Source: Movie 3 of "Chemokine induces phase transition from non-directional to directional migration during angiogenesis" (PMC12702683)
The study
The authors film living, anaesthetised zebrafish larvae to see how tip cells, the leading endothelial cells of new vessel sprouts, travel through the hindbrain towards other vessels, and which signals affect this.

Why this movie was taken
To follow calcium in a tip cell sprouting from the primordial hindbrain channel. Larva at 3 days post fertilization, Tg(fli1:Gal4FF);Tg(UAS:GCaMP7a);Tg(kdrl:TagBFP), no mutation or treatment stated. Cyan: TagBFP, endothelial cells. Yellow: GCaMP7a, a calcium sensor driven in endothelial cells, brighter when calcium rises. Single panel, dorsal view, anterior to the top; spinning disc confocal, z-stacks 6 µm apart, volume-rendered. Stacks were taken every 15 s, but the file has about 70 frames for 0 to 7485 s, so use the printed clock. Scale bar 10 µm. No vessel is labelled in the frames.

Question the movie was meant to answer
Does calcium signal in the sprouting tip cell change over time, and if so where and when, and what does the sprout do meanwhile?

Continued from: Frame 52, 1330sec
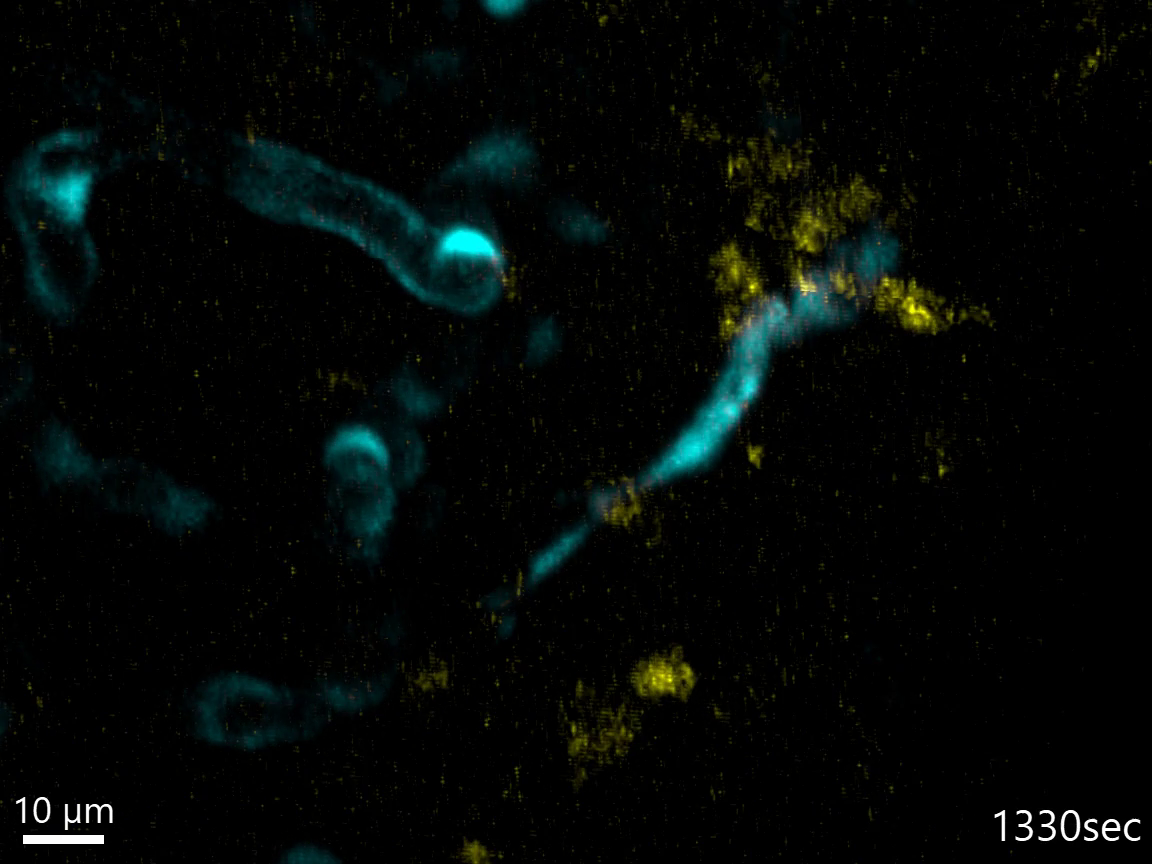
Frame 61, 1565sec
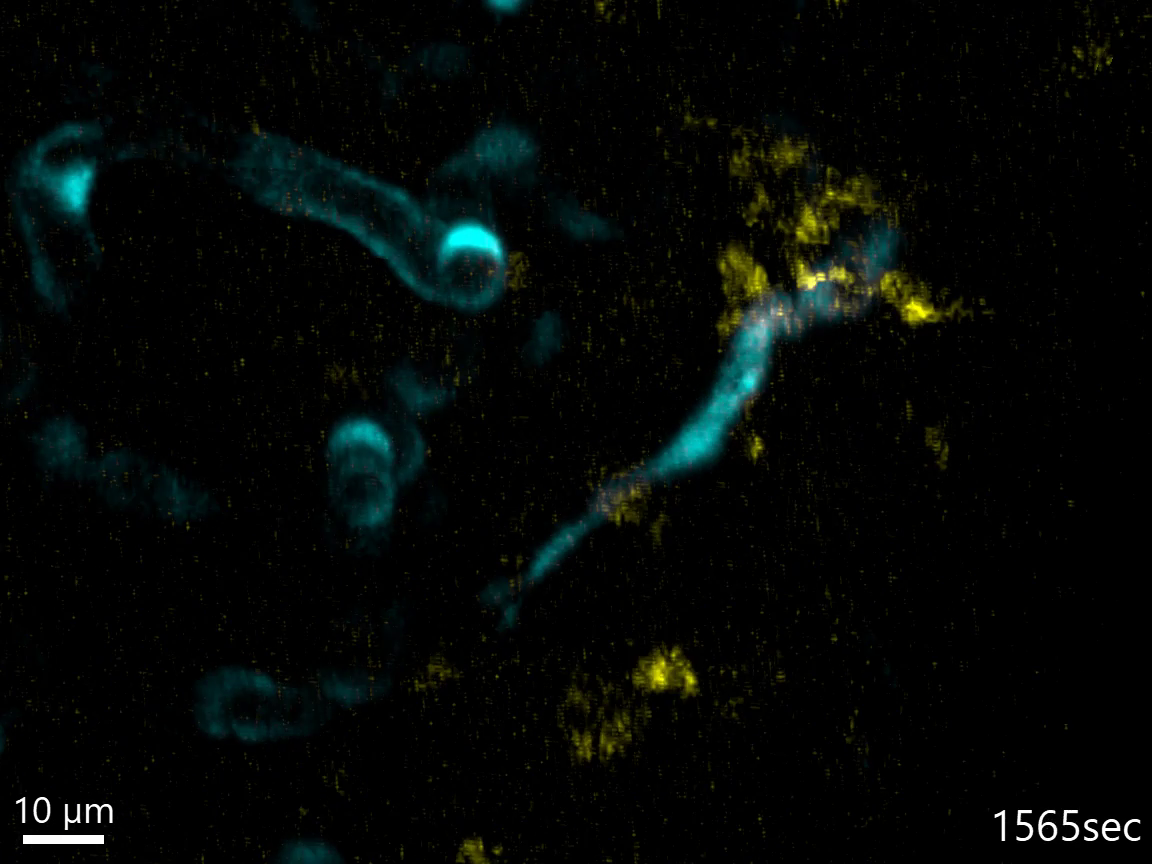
Nearly the whole tip cell now shows a calcium rise, just after the endothelium at the sprout's base has fired. GCaMP7a at the base was low at 1356 s, high at 1383 and 1409 s, and low again at 1461 s. It then rose from low at 1487 s to an intense peak just behind the bend at 1513 s. By 1539 s the base had mostly cleared, while signal ran from the bend through the shaft and fork into the surviving branch and its tiny tip processes; by 1565 s all of this was dark.

This is the first clear rise in the shaft, so that region has working sensor and its usual silence reflects low calcium. The base and the tip cell lit in successive frames with the bend between them, which favours two cells meeting there over a single cell with two compartments. The order suggests calcium or a messenger passed forward, or one stimulus reaching both, but a wave between frames was not caught, and the earlier pulse at 1383–1409 s had no such sequel. In zebrafish trunk sprouts most tip and stalk cell oscillations occur independently (PMC4720519), so coincidence remains possible.

The surviving branch is strongest at this time, brighter than in its earlier events, yet it neither withdraws nor advances clearly by 1565 s. The withdrawn branch has not regrown, and the two tiny processes are clearer in TagBFP.

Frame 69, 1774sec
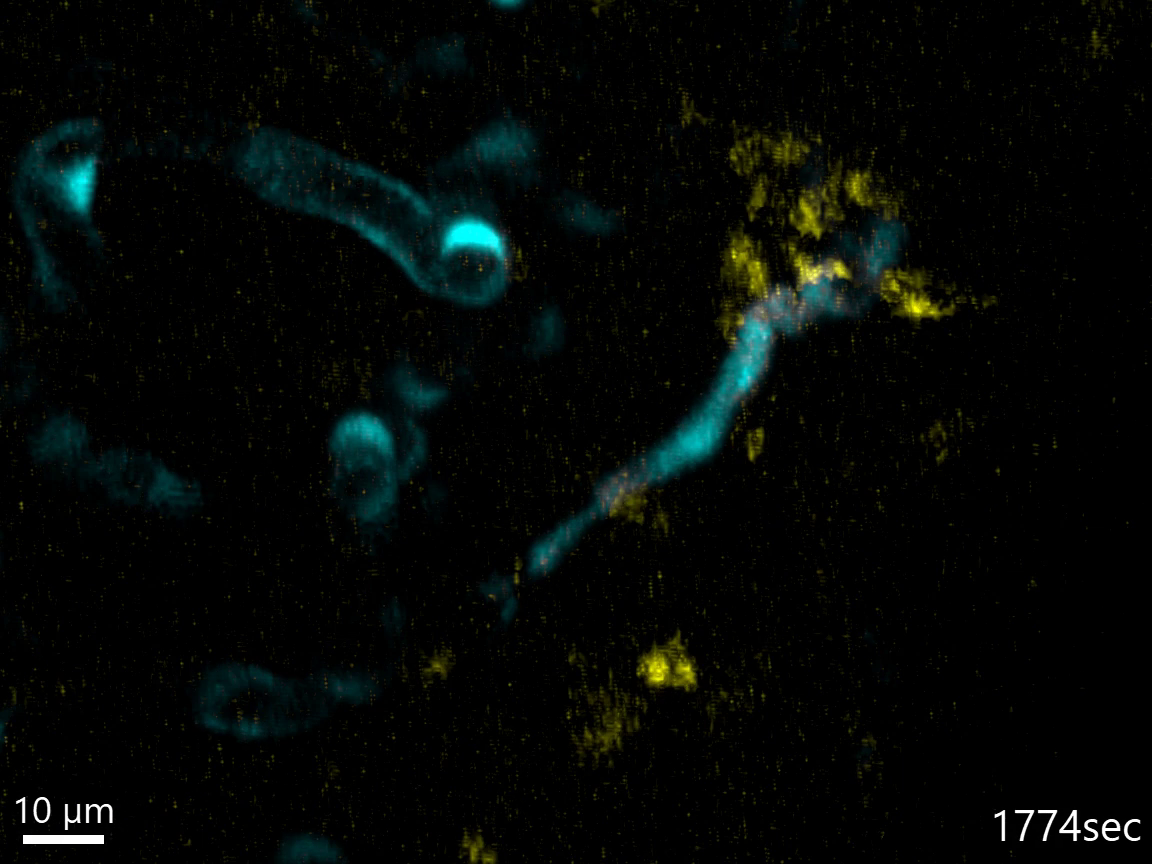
The tip cell's surviving branch fires again, this time without the shaft. At 1696 s GCaMP7a lit the distal branch and one of the tiny processes at its tip, stayed bright at 1722 s while the process faded, and was dim by 1748 s. It therefore lasted at least 26 s, longer than earlier branch events, which filled a single frame. The fork brightened a little, but the shaft stayed near rest, so calcium remained within the front of the cell. Such a restricted signal probably reflects local entry through membrane channels, with release from nearby stores also possible.

The base had fired just before: bright behind the bend at 1643 s, partly faded at 1669 s, near rest at 1696 s. Base before branch is now the commonest order, seen within a frame or so before five of the eight branch events so far, somewhat more often than chance timing would give. Loose coupling or a shared stimulus is therefore plausible, but three branch events came without a strong basal pulse and several basal pulses had no branch event.

Two strong events within about 160 s have not made this branch withdraw, and up to 1774 s it has not clearly advanced either. Calcium events in a branch therefore do not by themselves cause its immediate loss.

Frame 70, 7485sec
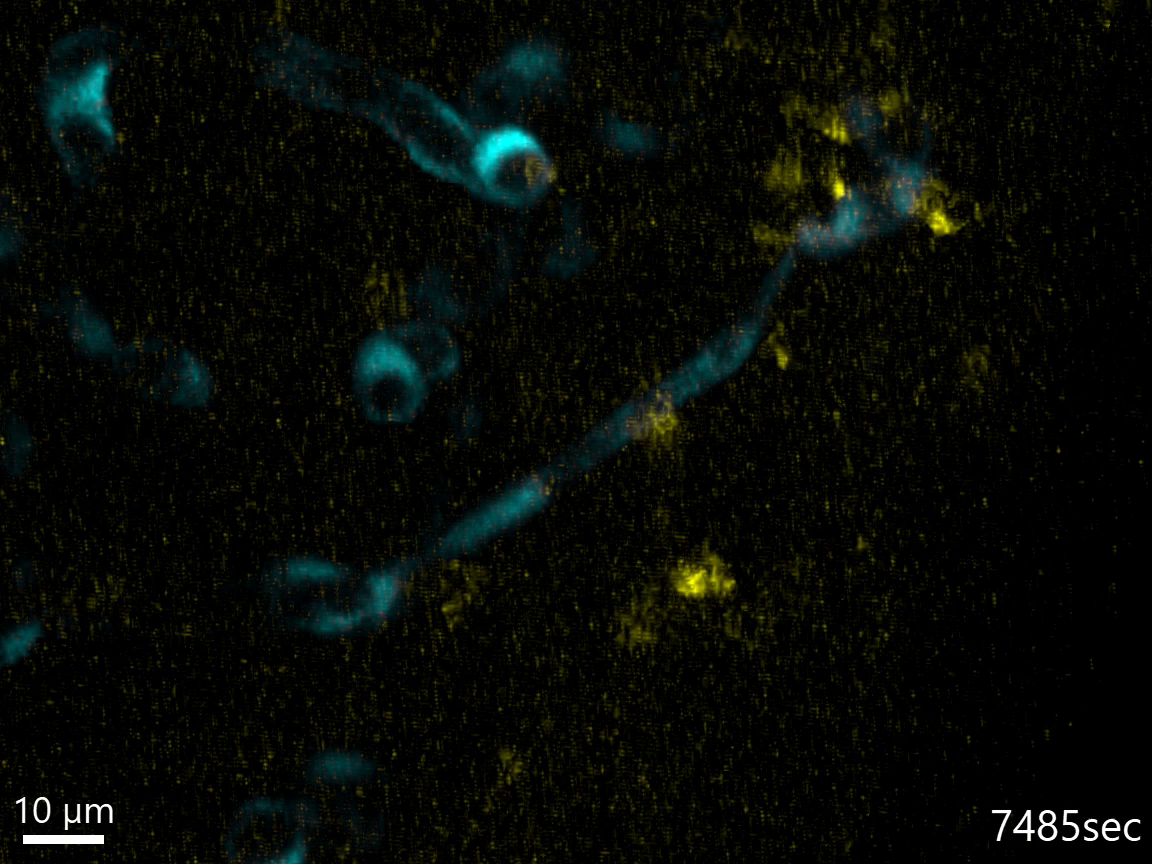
The tip cell has apparently reached its target: the front has extended about 20 µm beyond its earlier outermost processes, and TagBFP now runs continuously from the sprout to a looped vessel farther into the hindbrain, probably a central artery. The forked tip is gone, as expected if its probing processes found that vessel, probably followed by new junctions. This file skips from 1774 to 7485 s, but the companion movie of the same sprout, covering 4575 to 7401 s, shows a single process approaching the loop, a small bud rising from the loop towards it from about 4950 s, and a lasting bridge from about 5300–5460 s. The target vessel may therefore have helped close the gap, and the advance averaged roughly 20 µm per hour up to contact. No continuous lumen is evident, so blood flow through the connection is not shown.

The thick TagBFP stretch near the bend has thinned to a strand, and a bright segment now lies near the contact, so cytoplasm, perhaps with the cell body, has moved forward.

GCaMP7a shows no clear transient in the sprout here, and in the companion movie the front shows no comparable rise while the base still fires several times. Branch events thus belonged to the probing period and had largely stopped during the final approach, but whether their loss allowed steady extension is not shown.

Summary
A tip cell led a vessel sprout through the hindbrain, probing with thin branches, while two regions of endothelium produced brief calcium rises. At the sprout's base, GCaMP7a rose about eleven times in the sampled frames between 78 and 1643 s, irregularly and usually clearing within 26–80 s; it was also partly raised at 0 s. Store release or membrane entry, followed by pumping, could explain such pulses. The tip cell signalled less often: faintly at 365 s, then at 548, 678, 861, 1148, 1278, 1539 and 1696–1722 s. Most of these events stayed in the branches and fork, but at 1539 s the rise filled the shaft too. Five of the eight followed a basal pulse within a frame or so, which hints at loose coupling; the others, and several basal pulses without a sequel, argue against a strict relay.

The longer branch first gained about 2 µm and lost it again by about 860 s. The shorter branch then emptied of TagBFP while the longer one refilled, and by 1330 s the shorter branch was gone and tiny processes at the surviving tip reached about 19 µm from the fork. By 7485 s the front had extended a further 20 µm or so and apparently joined a looped vessel. A companion movie of the same sprout places the lasting bridge at about 5300–5460 s.

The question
The movie answers much of it. Calcium does change, in short transients at the base (78, 261, 548, 1017 and 1513 s are clear) and in the tip cell (678, 1148, 1539 and 1696 s). The front fired during the non-directional, probing stage; the companion movie, 4575–7401 s, shows no comparable front events during the directed approach, although the base still fires. So front signalling goes with branching and probing, in this one sprout. Basal pulses had no visible immediate effect on extension. The shorter branch was lost after repeated events, but was already thinning; the surviving branch had two strong events, at 1539 and 1696 s, and neither advanced nor withdrew clearly by 1774 s. Nothing was perturbed, sampling is coarse and 1774–4575 s is unseen, so calcium's role in migration is unproven.

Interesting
1. Basal pulses largely stopped at the bend, and at 1539 s the whole shaft and branch lit up just after the base had cleared. Working sensor in the shaft makes uneven expression a poor explanation, so the bend is probably a junction between a following cell and the tip cell. In zebrafish trunk sprouts, tip and stalk cells both oscillate, mostly independently (PMC4720519). Junction and nuclear markers, with faster imaging and gap junction block, would test the boundary and the apparent base-to-tip order.

2. Early on the shorter branch was the most active part of the front, and it was the one lost; yet the surviving branch later fired at least as strongly and stayed. Frequent calcium entry may favour withdrawal, perhaps through Piezo1 and calpain as reported in other zebrafish brain sprouts, but activity alone did not decide the outcome. Confidence is low with two branches. Many branches should be scored at higher speed, with Piezo1 or calpain inhibition and local calcium uncaging.

3. The thick TagBFP stretch near the bend thinned, and a bright segment lay near the contact by 7485 s. The cell body may have moved forward, leaving a strand behind; in a companion movie with labelled nuclei, the nucleus of another tip cell does travel along its sprout and lies in the bright, thick part. Confidence is moderate here. A nuclear reporter in this line would settle it, and a junction marker with blood tracer would test the connection.

